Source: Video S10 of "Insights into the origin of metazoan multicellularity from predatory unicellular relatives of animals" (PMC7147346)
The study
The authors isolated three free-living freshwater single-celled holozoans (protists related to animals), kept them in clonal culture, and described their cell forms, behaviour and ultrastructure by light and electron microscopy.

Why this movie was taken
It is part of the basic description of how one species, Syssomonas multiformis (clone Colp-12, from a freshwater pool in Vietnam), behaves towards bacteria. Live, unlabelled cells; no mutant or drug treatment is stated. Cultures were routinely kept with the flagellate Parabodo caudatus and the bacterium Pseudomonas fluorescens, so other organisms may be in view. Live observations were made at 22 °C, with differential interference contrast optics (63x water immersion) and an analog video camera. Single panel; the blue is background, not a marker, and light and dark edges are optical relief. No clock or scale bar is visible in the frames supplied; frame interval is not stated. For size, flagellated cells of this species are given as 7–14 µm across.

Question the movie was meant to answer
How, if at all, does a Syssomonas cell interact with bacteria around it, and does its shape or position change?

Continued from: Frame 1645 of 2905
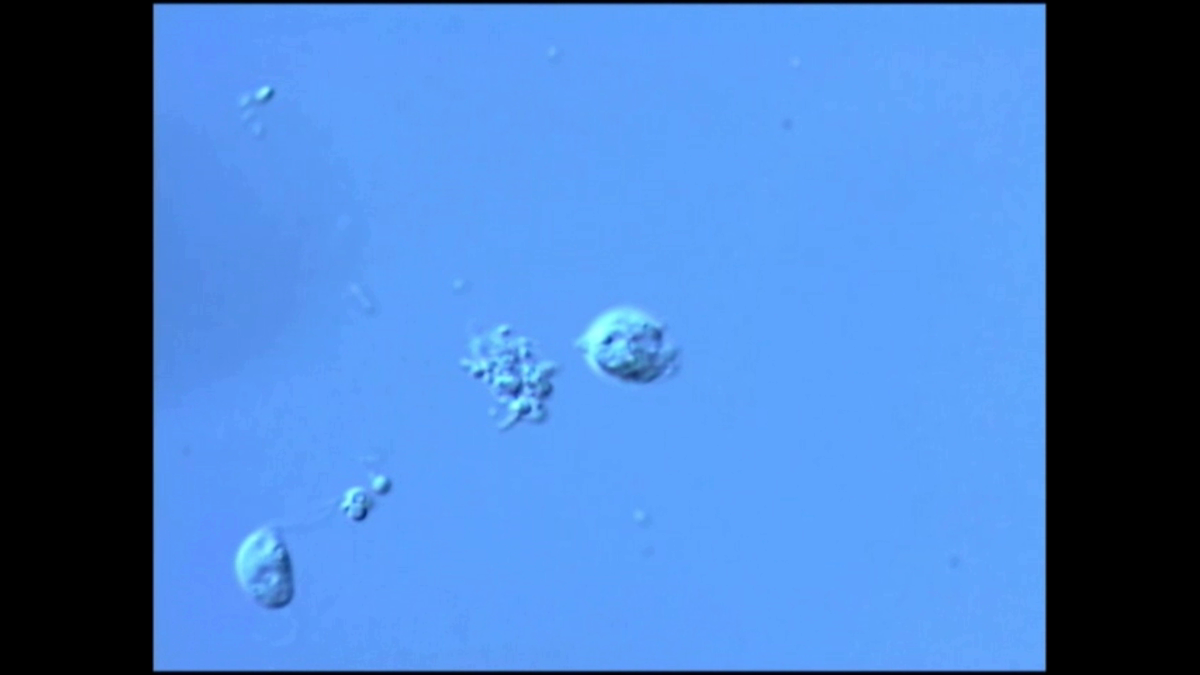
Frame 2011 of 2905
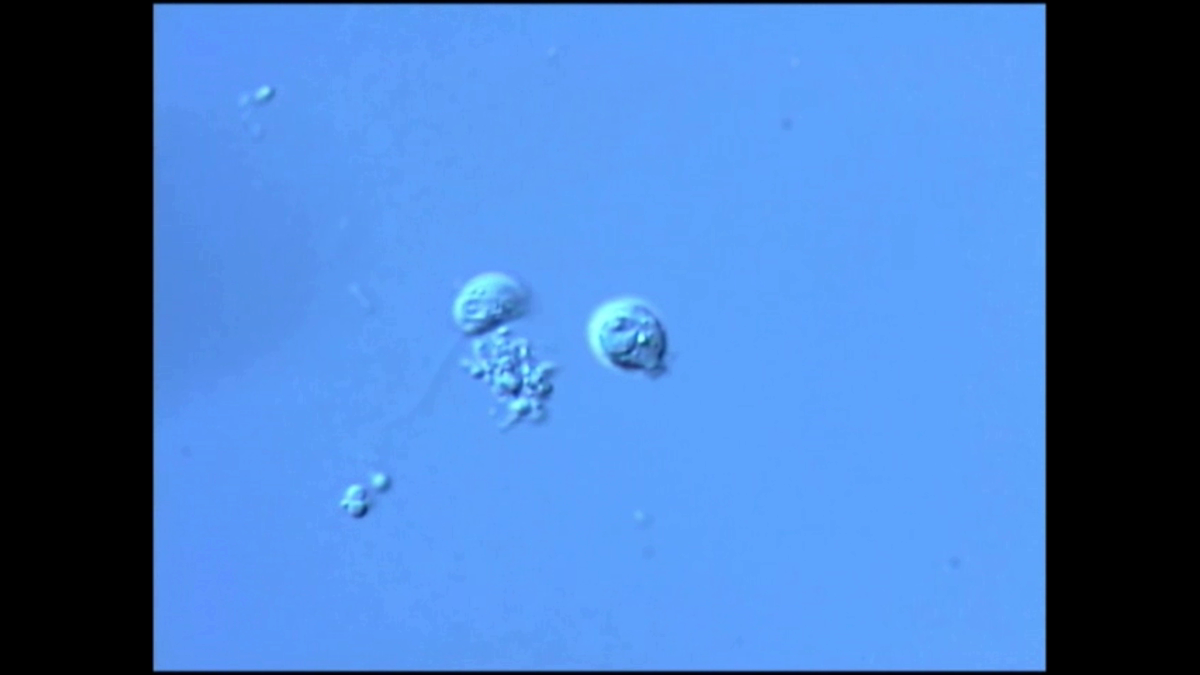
The Syssomonas cell is probably drawing the labelled bacteria in, completing much of the engulfment suspected earlier. For most of the interval it barely travels and stays extended toward them, with a ragged lobe at the contact side. It then shortens and rounds up, and the granular fringe shrinks to a small tuft. No separate bacteria are left behind where the fringe had been, which favours uptake over merely pushing them aside. Actin-driven membrane extension followed by actomyosin retraction is a likely mechanism, but bacteria could still be hidden beneath the cell or stuck to its surface. The large rounded inclusion now visible could be a food vacuole, though a similar one was present before contact. The point on the trailing side disappears early, by retraction or defocus.

The plump flagellate, probably Parabodo, swims to the larger clump, lingers, then moves around its edge, perhaps grazing. Its long trailing flagellum remains visible. Neither cell visibly responds to the other.

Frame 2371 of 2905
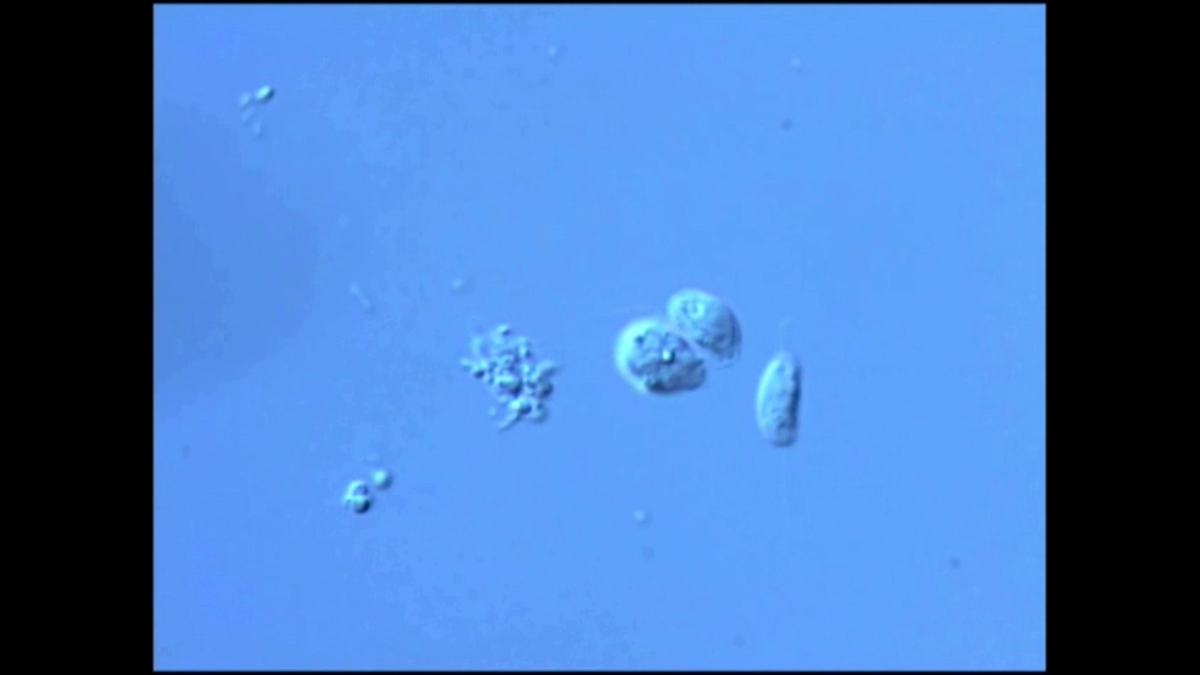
The Syssomonas cell seems to go on handling the bacteria at its edge while tolerating a probable Parabodo pressed against it. The small tuft persists and loosens into a soft fringe, so uptake was less complete than I suggested. Late in the interval the cell broadens on that side, and a smooth lobe occupies the place of most of the fringe. Actin-driven extension of the cell around the last bacteria is likely, but they could lie beneath it, and no closing cup or new vacuole is resolved.

The Parabodo leaves the larger clump, meets Syssomonas and slides around its margin, slowing near the feeding side with its flagellum trailing. Syssomonas shifts a micrometre or two as the visitor nears, mostly before the two visibly touch, then creeps a little farther. A push by the cell body therefore cannot explain the start; currents from the visitor's flagella or the cell's own creeping could. A distinct boundary stays between them, so contact alone has not led to capture; the visitor may be after the same bacteria.

A slender flagellate with threads at both ends, also probably Parabodo, arrives without touching them.

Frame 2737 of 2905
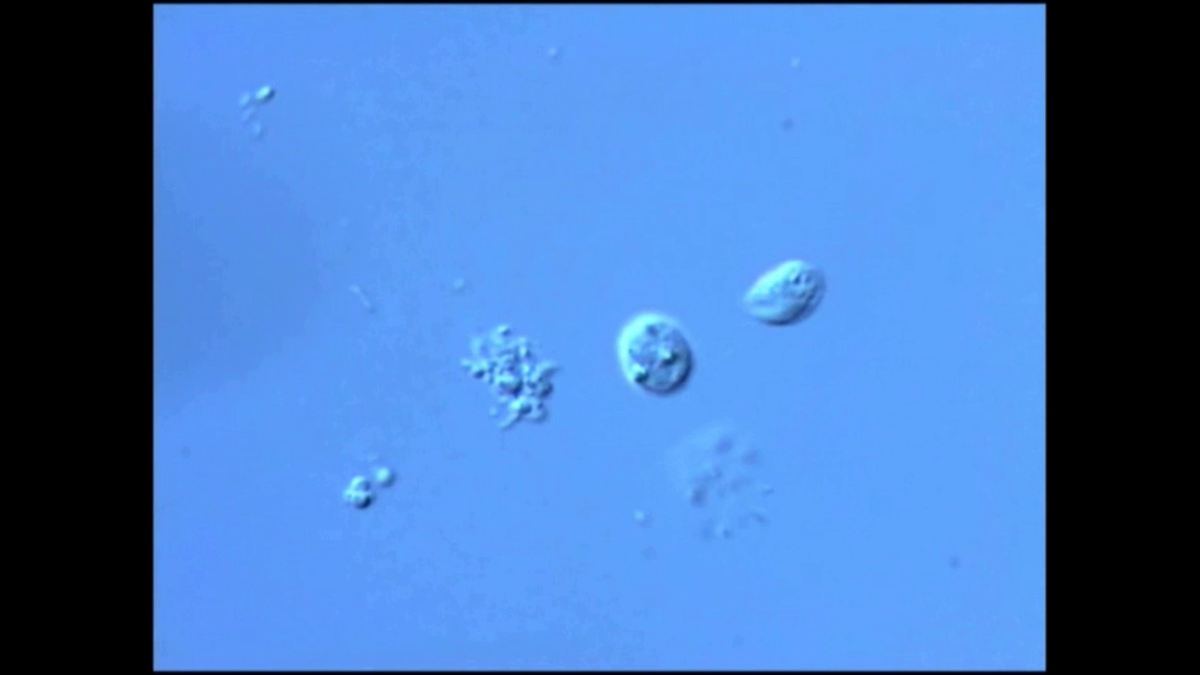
The Syssomonas cell retracts its feeding-side lobe and returns to a smooth, rounded form, probably having taken in at least some of the labelled bacteria. While the probable Parabodo is pressed against it, the cell stays drawn out toward the visitor. After they part, the cell still has an angular edge there, then it rounds up. Defocus blurs part of this change, but the outline is sharp and smooth at the end. Cortical actomyosin tension probably pulls the lobe back.

A faint wisp hangs off the contact side for a while after the visitor leaves, but by the end no fringe or separate bacteria remain beside the cell, and it has barely moved relative to the larger clump. This strengthens the case for uptake, though some bacteria could lie underneath or have left with the Parabodo. Rounded and refractile inclusions are clear inside, but none can be traced to a newly formed food vacuole.

A probable Parabodo turns nearby, its long flagellum at times pointing toward Syssomonas. A second one crosses from the larger clump, skirts or slightly overlaps the Syssomonas margin with its flagellum trailing along it, and swims off. Neither is captured. A loose cloud of small bodies, probably floating bacteria, also drifts past at another depth.

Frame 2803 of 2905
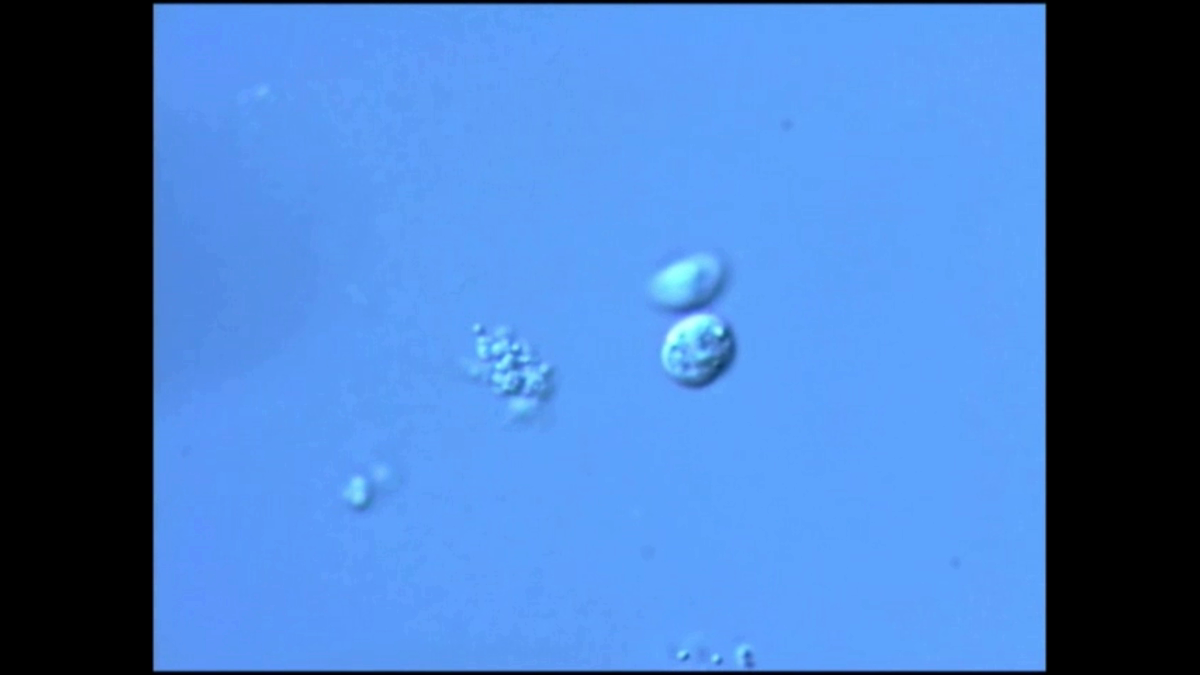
The Syssomonas cell moves off from its feeding site and has probably lifted away from the surface. It barely moves at first, then slides about 6 µm away from the larger clump, starting before the probable Parabodo reaches it. A push by contact therefore cannot explain the start, though currents from the visitor's flagella could; weak flagellar thrust or release of adhesion is also possible. Late on, its inclusions rearrange, so it rolls again. It is sharp while settled particles blur, supporting a rise to another level.

No bacterial group emerges from beneath the departing cell. This favours uptake of the labelled bacteria, although the final defocus could hide stragglers.

The Parabodo, with threads visible at both ends, turns back, touches or closely overlaps Syssomonas, then passes along its margin out of focus. Syssomonas stays rounded and does not capture it.

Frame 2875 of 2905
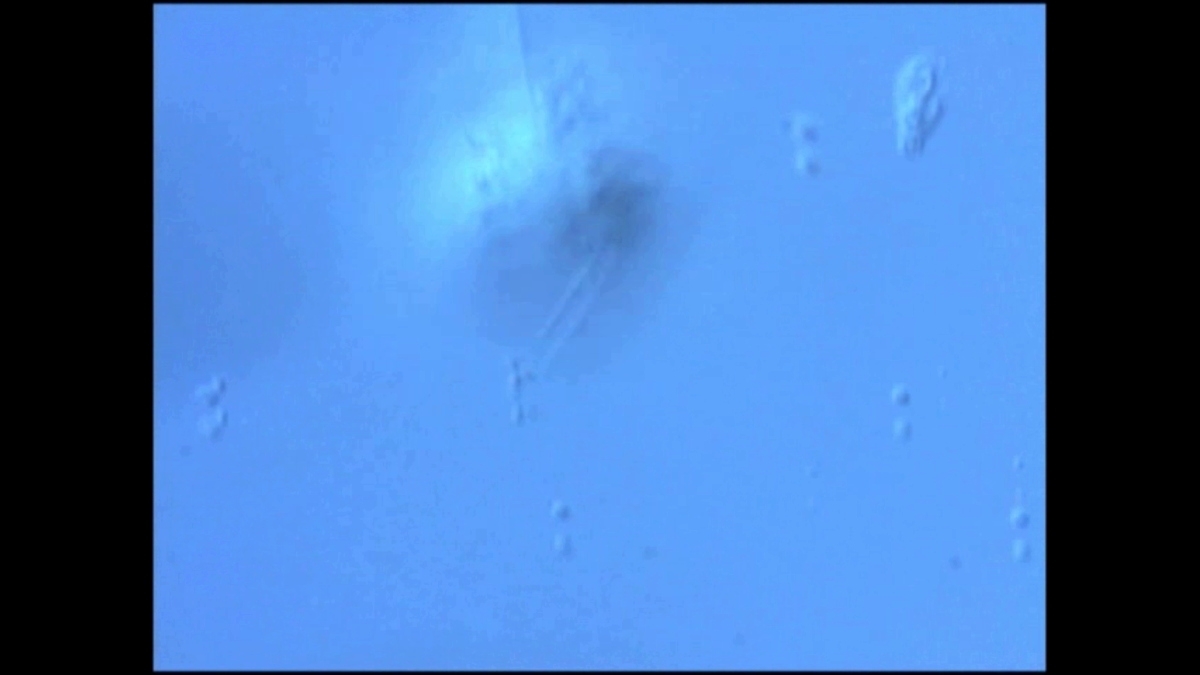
The Syssomonas cell leaves its feeding site by swimming, and its body turns oval as it goes. It barely moves while the probable Parabodo brushes around it, then speeds up, travels more than 40 µm past the larger clump and swims out of view. Its inclusions keep rearranging, so it rolls as it goes. Thrust from its posterior flagellum is the likeliest cause, though the flagellum is not resolved here; contact may have triggered the departure. The Parabodo, with a thread visible, moves off the opposite way uncaptured. The two cells separate quickly, so I assign their identities mainly by the refractile granules in Syssomonas.

With settled particles briefly sharp again, no group of bacteria remains at the feeding site. This removes much of my earlier worry about defocus hiding stragglers and strengthens the case for uptake, though a closing cup or new food vacuole was never clearly seen.

The final view is a different area, apparently blurred by stage movement, where Syssomonas cannot be identified.

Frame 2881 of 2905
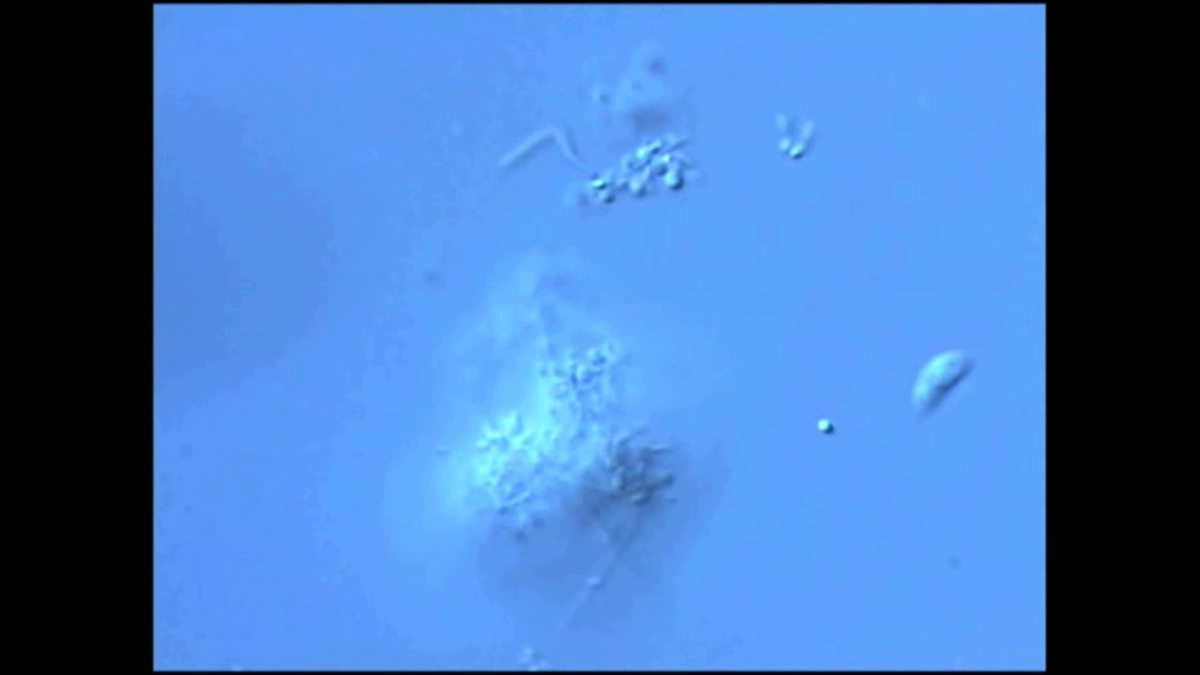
No Syssomonas behaviour can be read here, because the specimen is still being moved under the objective and no cell can be securely identified as the one that fed. The bacterial mass, a small particle and the bean-shaped cell beyond it all shift together by nearly the same amount, so that cell's change of position is mostly carriage by the stage, not swimming.

As the motion smear clears, the hazy mass resolves into a thick aggregate with short rods projecting from its surface, probably bacteria bound together by secreted matrix or debris. The doubled bodies seen before become single, so their pairing was motion smear, not cell division.

The bean-shaped cell is smooth-edged and granular, with no flagellum visible. It could be Parabodo or the departed Syssomonas, which had turned oval. A bent thread beside a newly visible clump of rounded bodies is probably a filamentous bacterium or a loose flagellum. This view therefore adds nothing to the case for uptake.

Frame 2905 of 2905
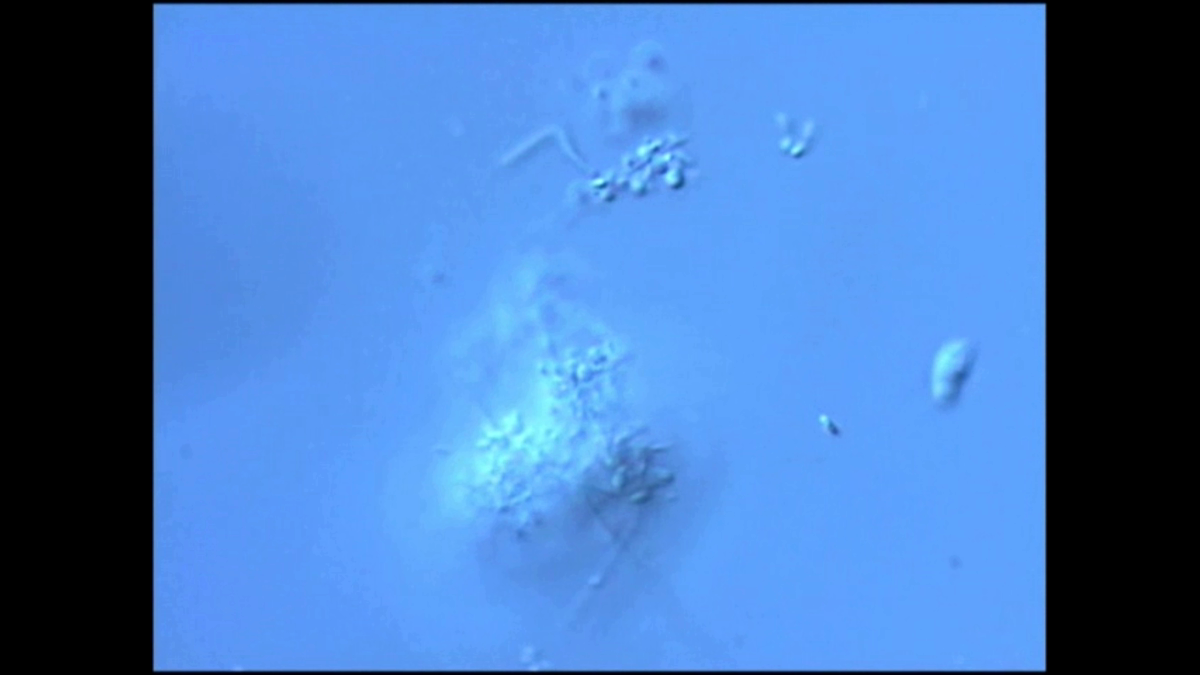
The bean-shaped cell is alive and turning on its own: it swings from oblique to upright and partly back, then settles nearly upright after shifting only slightly, while the clumps beside it end where they began. Such rapid swings in a cell this large suggest flagellar beating rather than Brownian motion, though no flagellum is visible. It could still be Parabodo or the departed Syssomonas.

The small particle changes from a round profile to a short rod almost in place, so it is probably a rod-shaped bacterium tipping from end-on to lying flat, by Brownian motion or its own motility.

A brief focus change reveals chains of rounded bodies and a thin filament at another depth, reaching from the aggregate toward the neighbouring clump. The aggregate is therefore three-dimensional. The bent thread keeps its shape, favouring a bacterial filament or detached flagellum over a beating one.

No feeding is visible here. Across the movie, uptake of bacteria by Syssomonas remains probable, but unproven.

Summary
Syssomonas multiformis is a predator that can swim with a posterior flagellum and reshape its surface, probably through cortical actin. Times are frame numbers because the frame interval is not stated. Early on the round cell rolled and wandered around two clumps, left briefly and returned, with its trailing flagellum visible at the margin at times (about 166–226). Rolling stopped by about 400 and the cell had nearly halted by 607; by 901 it had crept between the clumps, the smaller labelled on screen as bacteria. The stage moved around 901–913. From about 1070 to 1279 the cell extended a ruffled, angular lobe and reached the labelled bacteria. It spread over them by 1645, partly rounded up by 2011, and extended a lobe again by 2371 while a probable Parabodo pressed against it. By 2737 it was smooth and round, with no separate bacteria beside it. It then moved off, rolling and turning oval, and swam more than 40 µm out of view by about 2871; no bacterial group remained at the site. After the final stage movement it could not be securely identified.

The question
The movie answers partly. It clearly shows that the cell approaches bacteria, touches them, changes shape against them and later leaves. Frames 607–1279 show the approach and first deformation, 1645–2371 the spreading and repeated extension, 2737 the return to a round form, and 2803–2875 the departure. Uptake of the small clump is probable, because its bacteria disappear at the contact site and do not reappear when the cell leaves. It is not proven: a rounded profile appeared inside the contact side around 1611–1750, but a focus change makes it ambiguous, no closing cup was followed, and some bacteria could have stuck to the cell or left with the visiting flagellate. The larger clump was not visibly consumed.

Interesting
1. The cell did not capture probable Parabodo, even one pressed against it (about 2130–2475). It could be satiated, occupied with bacteria, or unable to seize an active swimmer. The lack of capture is clear, but the cause is a guess. Offer fed and starved cells labelled bacteria and Parabodo, separately and together, and score captures.

2. Rolling ceased before the creeping approach (by about 400, with creeping through 607–901) and resumed at departure (about 2780 onward). This could mark a switch from swimming to surface adhesion. I am fairly confident of the change, less so of adhesion. High-speed imaging of the flagellum, with interference reflection microscopy and actin inhibitors, would test it.

3. A short link joined the cell to the larger clump at 1279, and a point stayed on the cell by 1645 after the link was lost. It could be an adhesive filopodium, a flagellar base or attached bacteria. Confidence is low. Live membrane labelling, or actin and tubulin staining with electron microscopy, would distinguish them.

